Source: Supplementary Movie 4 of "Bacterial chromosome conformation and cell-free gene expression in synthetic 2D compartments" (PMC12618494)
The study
The authors trap living E. coli cells in flat, semi-open microfluidic compartments, lyse them in place so that their chromosomes are released into the compartment, and examine chromosome shape, bound proteins and cell-free gene expression by fluorescence microscopy.

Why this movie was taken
It is the no-protease condition, paired with another movie in which Proteinase K is added to the lysis buffer. Many E. coli MG1655 rpoC-HT cells sit in one large diamond-shaped compartment (about 100 × 70 µm, 1.5 µm high). The β' subunit of RNA polymerase carries a HaloTag, labelled before loading with the far-red dye MaP655-Halo, so the signal reports RNA polymerase; DNA is not shown. Cell walls were weakened with lysozyme, and the sucrose buffer is exchanged for a hypotonic lysis buffer. Single greyscale panel, widefield. The printed clock (h:mm:ss) runs from 0:00:00 to 0:11:48, about 2 s per frame. Scale bar 15 µm.

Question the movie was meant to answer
What happens to the RNA polymerase signal, in amount and location, when cells are exposed to lysis buffer without protease?

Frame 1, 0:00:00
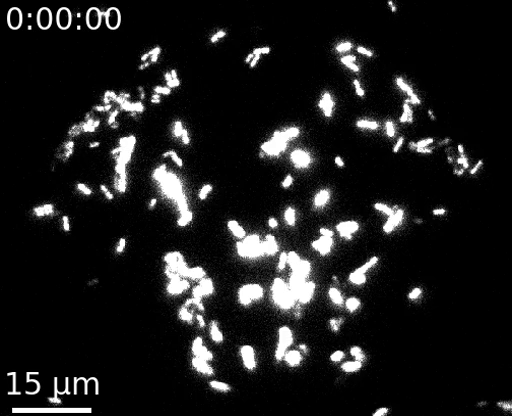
Each *E. coli* cell here still holds its RNA polymerase inside its envelope. The HaloTag on β' marks both core enzyme and holoenzyme, and the signal sits in compact bodies, mostly about 2-3.5 µm long, with almost none in the medium between them. In living *E. coli*, β' spends almost all its time bound to DNA, either specifically or nonspecifically [PMC4488752], so what we see is largely the nucleoid, plus a smaller mobile pool. Some of the smaller rods show paired bright lobes, possibly two nucleoids or two adjoining cells; without a DNA label I can't tell.

Lysozyme has cut the peptidoglycan that normally resists turgor, so sucrose outside now balances the cytoplasm osmotically. Many cells are still rods, so the weakened wall keeps its shape there, while rounder bodies in the central clumps may be spheroplasts or cells seen end-on or piled together. Nearly every cell, not only the clumps, saturates the display, so brightness can't be compared between cells and modest changes inside them would be hidden.

Hypotonic buffer should drive water in and rupture the membranes. Free polymerase should then escape through the openings within seconds, whereas DNA-bound enzyme should stay with the released chromosome until it dissociates. With no protease to digest it, whatever signal is lost should reflect release, dilution or bleaching.

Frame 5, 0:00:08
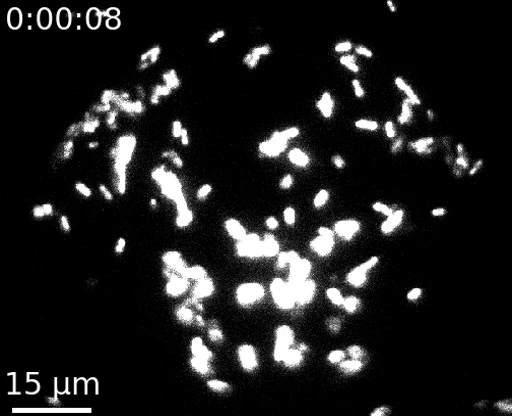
The *E. coli* all still hold their polymerase; nothing has lysed yet. Over these 8 s the cells along both upper edges, in the right corner and in the lower part of the compartment blur progressively, and two small rods low in the compartment come to look like faint, rounded patches. This resembles swelling or leakage, but whole neighbourhoods soften together and by the same steady steps, whereas lysis should strike cells individually. The right-edge cells lose almost half their sharpness and yet keep their total signal to within a few percent, while the long clump at left becomes sharper. A shifting or tilted focal plane explains that combination; a failing membrane would not.

The medium supports this reading. A burst spheroplast should free its mobile polymerase within seconds, but the open gaps between cells stay as dark as at the start. The sucrose is therefore probably still balancing the cytoplasm, and the lysis buffer has not yet reached the cells, or not at a concentration low enough in solute to drive water in. The walls, though weakened, still hold the rods in shape.

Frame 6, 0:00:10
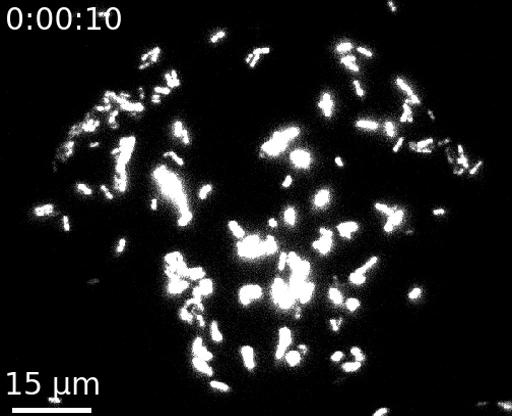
Every *E. coli* cell still keeps its polymerase, and the blurred cells become sharp again within one 2-s frame. Lower-left and lower-right cells, the right-corner group and those along the upper edges all regain crisp rod or angular outlines together. A ruptured cell could not regather its polymerase, so this recovery confirms that the focal plane had moved and that no envelope has failed.

The long clump at left and the round cells near the centre instead gain a wider haze at the same instant. Since they lose sharpness exactly as the edge cells gain it, they probably sit at a slightly different height within the 1.5 µm-deep compartment or are piled up, rather than leaking. The medium away from the cells remains dark, so no polymerase release is evident and the cells are still osmotically balanced.

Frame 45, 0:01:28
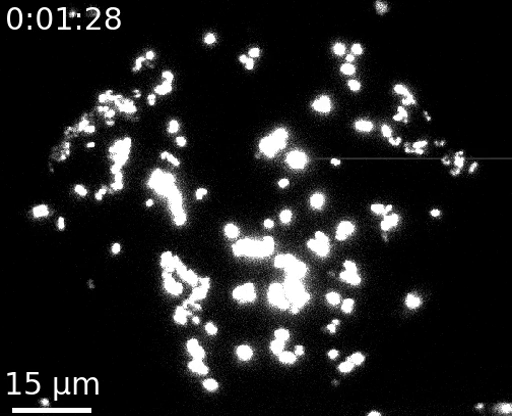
Within about 4 s, many *E. coli* lose their rod shape and become round, yet keep their polymerase. They barely change until 0:01:24; then a rod outside the compartment, the lone rod near the top and the bent group beside it shorten by 0:01:26, and by 0:01:28 most other rods have followed, so that isolated rods once more than twice as long as wide are now around 1.5 times. Probably the hypotonic buffer has only now arrived: water enters, and the lysozyme-weakened wall yields, leaving spheroplasts. Such near-synchronous rounding fits buffer arrival better than each wall failing independently. Shortening and separation into discrete bodies argue against blur, though without an envelope or DNA label I can't exclude nucleoid rearrangement.

The first rupture comes outside the compartment. The rod beyond the upper edge is a compact ball at 0:01:26 and a dimmer, mottled patch at 0:01:28, so rounding and bursting can follow each other within about 2-4 s. A cell in the surrounding channel probably meets the new buffer slightly sooner than cells inside, which buffer must reach through the compartment opening.

Some left-edge clusters and a few short rods change less, perhaps because their walls are less digested. The medium remains mostly dark, so rounding precedes any bulk polymerase loss.

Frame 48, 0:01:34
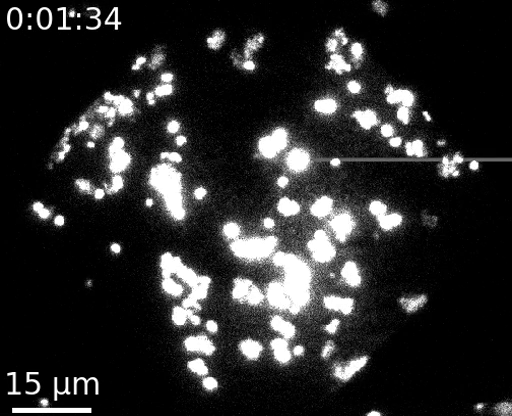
The *E. coli* inside the compartment are now bursting, one after another, within seconds of rounding up. A compact body beside the lower-right wall swells at 0:01:28 and opens by 0:01:30 into an irregular, mottled patch about 5 µm wide, while a smaller cell nearer the right corner fades to a faint smudge. The upper-edge cells and several central ones follow by 0:01:32-0:01:34. Each rupture takes no more than a frame or two, as expected when a weakened envelope fails under water entry.

The polymerase appears to split into two pools. The medium brightens around the centre and right, and this haze stops at the lower-right compartment wall, so at least part is released enzyme confined there rather than glare from saturated clumps. The patches persist for seconds, so their polymerase is probably still bound to expanding nucleoids, though unlabelled DNA leaves this unproven.

Much of the lower-left cluster and many small compact cells remain intact, consistent with uneven wall digestion. Rupture so soon after rounding supports the spheroplast reading.

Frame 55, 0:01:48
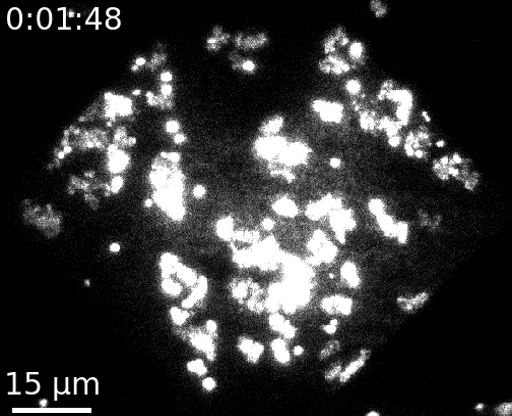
Lysis keeps spreading cell by cell, and the polymerase released from each burst cell still divides between a local patch and the shared medium. The compact body at the right corner opens by 0:01:36, as does one below the central pair. The far-left cells follow from about 0:01:38, becoming a mottled patch roughly 8 µm wide that dims as it widens. This suggests fast rupture, then slower nucleoid decompaction over several seconds that spreads the still-bound enzyme through a larger volume; some may also be dissociating.

The medium brightens steeply until about 0:01:42, then levels off by about 0:01:48, and its haze outlines the lower-right wall almost to the right corner while the space beyond the wall stays dark. That supports enzyme diffusing within the compartment, fed by successive ruptures, over glare alone. A levelling haze means release is now roughly matched by dilution and loss. The far left and the top stay darker, perhaps because less has been released there or because it escapes through an opening.

Several isolated compact cells remain unchanged, so lysis is incomplete. With no protease present, the patches remain clearly labelled.

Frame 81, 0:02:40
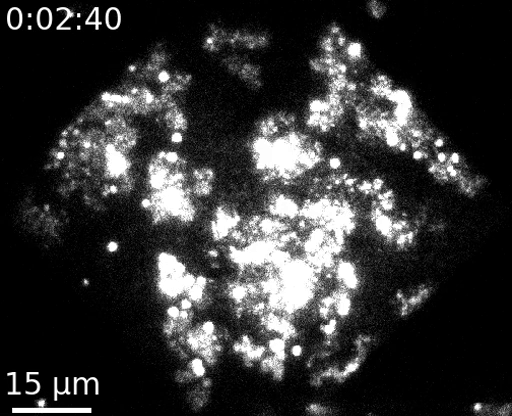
The burst *E. coli* now move from rupture to slower spreading: their polymerase stays with widening, grainy patches that run into one another. Between the central clumps, a gap still open at 0:02:14 fills with speckled signal by about 0:02:34, and beaded signal reaches toward the cells on the right from about 0:02:22. This probably reflects chromosomes decompacting and intermingling with enzyme still bound. The grains could be polymerase clusters, denser DNA or enzyme trapped in envelope fragments.

Ruptures continue sporadically: a compact cell at the upper edge opens by 0:02:22, and one left of centre becomes a mottled patch by 0:02:32. Several isolated cells still hold out.

The shared haze stays on a plateau until about 0:02:15-0:02:20, as these late ruptures keep feeding it, and only then begins to fade. Loss of free enzyme then outpaces release, probably by diffusion or flow out of the semi-open compartment; bleaching may contribute. The left-corner patch also widens and dims, consistent with dilution or slow dissociation. Retention of the other patches argues that most of their polymerase isn't freely diffusing.

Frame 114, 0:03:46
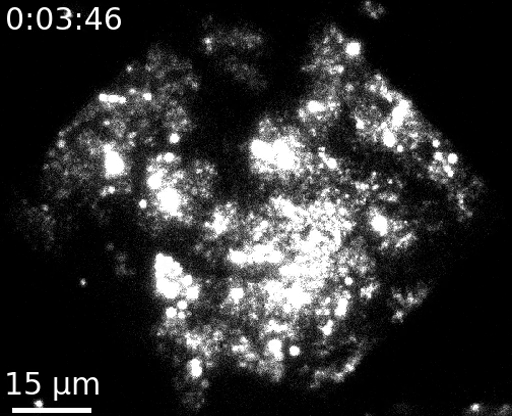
The burst *E. coli* are now in a slow phase: their polymerase spreads and thins within the merged patches over tens of seconds, while a few surviving cells still rupture abruptly. By 0:02:52 the isolated cell left of the lower-left cluster has become a faint smudge, and a compact cell on the upper-left side has also gone. At the right margin of the central mass, a bright body opens by about 0:03:02 into a wide, grainy patch that then fades, repeating the fast-rupture, slow-spreading sequence.

The central mass loses its solid saturation and becomes speckled, and the upper-left patches broaden and dim. Meanwhile the haze in the gaps that stay open drops to about half its plateau by roughly 0:03:20, so the freely diffusing pool is clearing faster than the patches fade. Decompacting chromosomes probably carry bound enzyme into a larger volume, while some enzyme dissociates and escapes gradually. Bleaching may contribute, but a tiny unsaturated spot at lower left holds steady through the interval, so it is unlikely to explain everything.

The lower-left cluster and several compact cells stay bright, perhaps unlysed. Substantial polymerase still remains in the patches.

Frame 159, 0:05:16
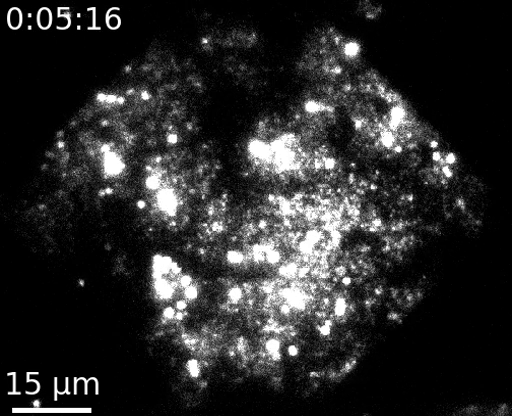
The polymerase on the spread chromosomes keeps thinning slowly over tens of seconds, and late ruptures are now rare. One comes by 0:04:00, when the bright body at the right of the central mass opens into a grainy trail. By 0:04:16 it has merged with its neighbours. A compact cell outside the lower-right wall is also lost by 0:04:00.

As the central mass fades, separate compact bodies emerge within it, and the bar at its left edge resolves into round bodies. Some of the solid brightness I attributed to merged chromosomes therefore came from unlysed spheroplasts or collapsed remnants. These keep their polymerase while the patches lose signal, so dilution and gradual dissociation remain likely; bleaching could still contribute, since saturation hides modest losses in the brightest bodies.

The gaps don't brighten as the patches dim, so freed enzyme probably leaves the semi-open compartment as fast as it dissociates. The persistent grains suggest that a slowly released fraction remains bound or trapped, even without protease.

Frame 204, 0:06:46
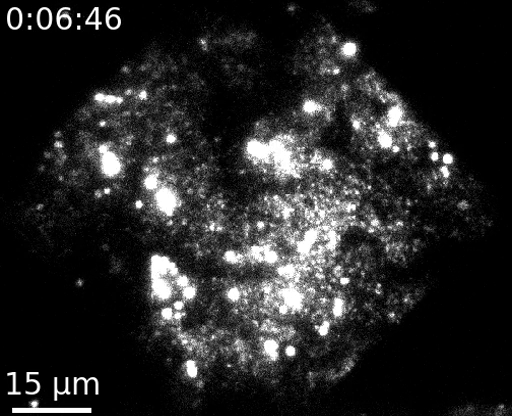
No further *E. coli* clearly rupture in this interval; the released material loses polymerase only slowly while keeping its overall layout. The central patch and the beaded signal to its right dim gradually over the 90 s, and many of their grains can still be recognised in place tens of seconds later. The irregular void beside the upper-right group, which earlier carried haze, grows darker still. Freely diffusing enzyme should have evened out such contrasts, so the remaining polymerase is probably still bound to DNA or held in remnants. The released chromosomes also seem close to their final spread, perhaps limited by their neighbours, entanglement or surface attachment.

The lower-left cluster, the right-edge group and most other compact bodies persist, suggesting unlysed spheroplasts or collapsed remnants, though saturation could hide modest losses.

The unsaturated patches lose roughly 10-20% of their signal, while the tiny reference spot at lower left loses only about 6%, some of it as the focus softens slightly. Bleaching and defocus alone therefore explain only part of the decline, and slow dissociation remains plausible, but one spot doesn't establish its rate.

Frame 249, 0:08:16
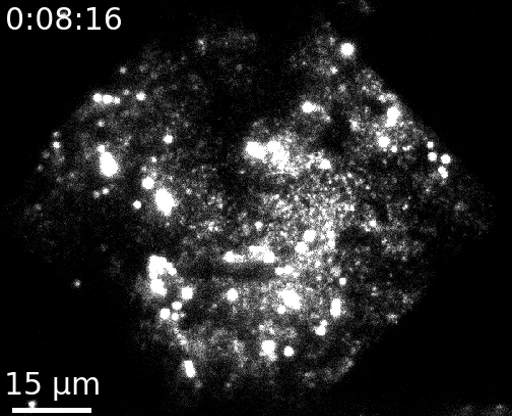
Two holdout *E. coli* bodies at the lower-left cluster burst in this interval, while the earlier released chromosomes stay near-stationary. A small round body on the cluster's inner side vanishes by 0:06:58, leaving only faint signal between its neighbours. At 0:07:46-0:07:52 a larger body on the cluster's outer, lower side opens, and a dim, grainy patch appears just beside it. Both losses complete within a few seconds and leave adjoining bodies unchanged, so these were probably intact spheroplasts whose weakened envelopes finally failed, more than six minutes after buffer arrival.

The grainy central patch and the beaded material to its right keep their outlines throughout, again arguing against a large freely mixing pool and fitting enzyme bound to DNA or trapped in remnants. The haze that widens at about 0:07:00-0:07:46 and sharpens into grains by 0:08:00 is mostly defocus, because intact bodies blur and recover with it, as does the tiny lower-left reference spot, which returns fully. Bleaching has therefore taken little from that spot.

Between the sharper endpoints, the material around the upper central clump becomes less saturated, and the elongated body below resolves into two round ones. Slow loss of surrounding enzyme may contribute. Most other compact bodies persist.

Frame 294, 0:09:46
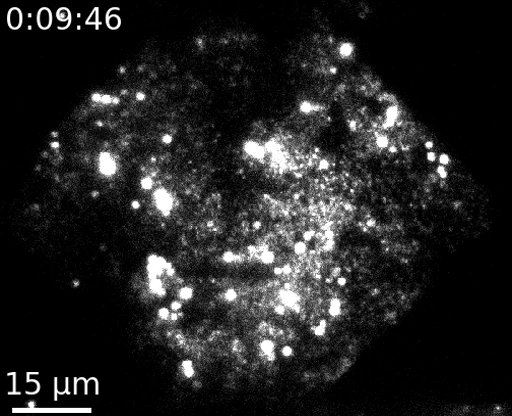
Most of the released polymerase stays where it is, but one more holdout *E. coli* body apparently lets go. Within the central patch, the upper of two adjoining compact bodies shrinks abruptly between 0:08:16 and 0:08:32 to a small spot, while its neighbour and other compact bodies stay sharp and bright, so defocus alone is unlikely. Probably a surviving spheroplast burst or leaked, its enzyme joining the surrounding material or escaping; I can't identify a separate new patch. A minor spot near the left-hand bright body also fades by 0:09:46. Lysis thus continues as a slow trickle of single failures.

Inside the patches, much of the grain pattern stays in place for a minute or more, more so than in the first minutes after bursting. Chromosomes entangled with their neighbours or attached to the surface, with enzyme still on them, would behave this way; much of the frame-to-frame flicker may be noise. The irregular void beside the upper-right group also stays dark, so the residual signal still isn't freely mixing. The patches fade by only about a tenth, no faster than the reference spot, so slow dissociation and bleaching are inseparable here. After about eight minutes of visible lysis, much polymerase still persists without protease, in both the released material and the compact bodies.

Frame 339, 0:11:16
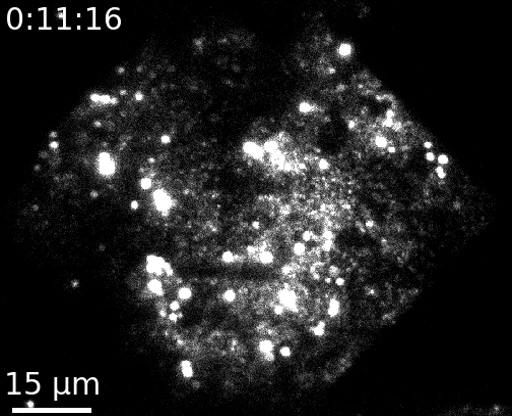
A few holdout *E. coli* bodies still burst, each within a frame or two, while most of the released material barely changes. At 0:09:52 one of two small paired bodies right of the central patch's dark gap disappears, and its partner soon fades into grains. At 0:09:56 the lower-left cluster loses a body from its middle, splitting in two. At 0:10:42 the round body below that cluster suddenly becomes a streak of grains reaching back toward it, which then fades to a faint trail. At 0:10:46 the elongated body near the upper-right wall collapses to smaller spots, with a grainy patch beside them. Sharp neighbours persist, so these are local events rather than defocus or bleaching.

An abrupt switch from compact body to grainy streak or patch is what a membrane failing around a nucleoid should look like, so these holdouts were probably spheroplasts that had stayed sealed until now, rather than slowly dissolving remnants. Their weakened walls may have been less digested, or shielded within clumps.

No burst brightens the medium, as expected if each frees little enzyme that quickly dilutes or escapes. The void beside the upper-right group stays open, and the central grains keep a stable outline. Much of the remaining polymerase therefore still seems DNA-bound or trapped, with slow dissociation and bleaching unresolved.

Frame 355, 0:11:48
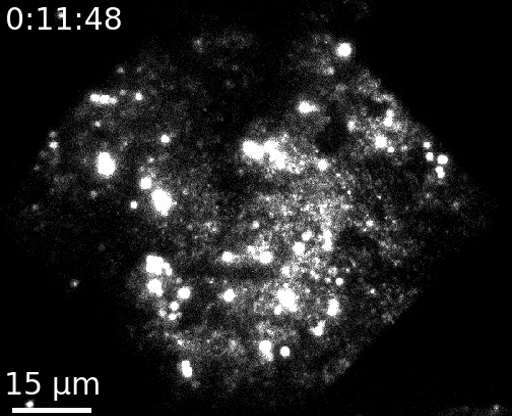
No *E. coli* body clearly bursts in these last 32 s: the system ends near-stationary, with polymerase still held in the released material and the compact bodies. The lower-left cluster, the right-edge group and the central bodies all persist, and the central grains keep a stable outline. Single grains flicker from frame to frame, which could be DNA fluctuating with enzyme still attached but could equally be noise, so I wouldn't read motion into it.

The void beside the upper-right group stays dark, as expected if polymerase-bearing chromosomes border it rather than freely mixing enzyme.

Without protease, then, lysis released a mobile pool that largely disappeared, while a substantial fraction stayed local for about ten minutes. Unlabelled DNA leaves binding versus trapping unproven. In the paired Proteinase K movie, cells round and burst in a similar way but leave no lasting grainy patch, so the fraction retained here is probably enzyme that a protease can reach once the envelope has opened, rather than enzyme sealed inside fragments.

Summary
*E. coli* RNA polymerase divides between a chromosome-associated majority and a mobile pool, both kept in by an envelope whose wall lysozyme had weakened. Until 0:01:24 the cells kept their polymerase and rod shape; earlier blurring was focus drift. Over about 4 s, by 0:01:28, many rounded, probably as hypotonic buffer arrived and water entered. One cell outside the compartment burst by 0:01:28 and those inside from 0:01:30, one by one, each within a frame or two. Part of the polymerase brightened the shared medium, which stayed on a plateau from about 0:01:48 to 0:02:15 and fell to about half by 0:03:20, probably by escape from the semi-open compartment. The rest stayed in local patches that widened, became grainy and partly merged by about 0:02:40, as expected if decompacting chromosomes carry bound enzyme. These patches thinned fastest until about 0:05-0:06, then slowly. Many compact bodies, probably unlysed spheroplasts, kept their signal, and single ones burst at intervals from 0:06:58 to 0:10:46. Substantial polymerase remained at 0:11:48.

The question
Location is fairly clear: polymerase goes from compact cells (0:00:00, 0:01:28) to broad, grainy, mostly local patches (0:03:46), which persist with little change in outline from 0:08:16 to 0:11:48. Amount is answered only partly. The displayed signal nearly doubles at lysis, because saturated cells spread into unsaturated patches, not because polymerase increases; it then falls by about a third to two fifths between 0:03:00 and 0:11:48. Small, mostly unsaturated patches at the upper edge lose about half their signal between 0:02:10 and 0:05:16, whereas a small reference spot stays steady to 0:08:16, so bleaching is probably not the main cause of that early loss. Saturation, focus changes and incomplete lysis prevent a retained fraction from being measured. In the paired Proteinase K movie, burst cells leave no lasting patch and over 90% of the displayed signal is gone by 0:03:18, with a few compact bodies surviving. The retained fraction here is therefore protease-sensitive. The authors' caption calls it chromosome-bound; that is likely, but the missing DNA label leaves it unproven in this movie.

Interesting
1. Lysis is strikingly uneven. Most cells rupture from 0:01:30 to about 0:02:00, yet others open abruptly at about 0:06:58, 0:07:48, 0:08:24, 0:09:52, 0:09:56, 0:10:42 and 0:10:46, some leaving a fresh grainy patch. In the single-cell MukB movie, too, a rod rounds and stays a compact ball for over a minute before opening, so such holdouts are probably sealed spheroplasts. Uneven wall digestion or shielding within clumps could explain the spread. The timing is clear; its cause is not. A membrane dye and varied lysozyme exposure would test it.

2. The spread polymerase stays grainy, and its grain pattern settles: within two minutes it is largely rearranged soon after lysis (from about 0:02:50), but much of it stays in place from 0:08:18 onward. Enzyme clusters may sit on chromosomes that become entangled or surface-attached. My confidence is moderate that the settling is real, since continuing ruptures add to the early change, and low about what the grains are. DNA and membrane co-labelling, rifampicin pretreatment and single-particle tracking would help.

3. The released material doesn't fill the compartment evenly: a void beside the upper-right group loses its early haze by about 0:06:46 and stays dark to 0:11:48. Entangled or attached chromosomes may resist mixing, or DNA without polymerase may occupy the void. I'm fairly sure of the void, unsure of the cause. DNA staining and differently labelled strains would test this.

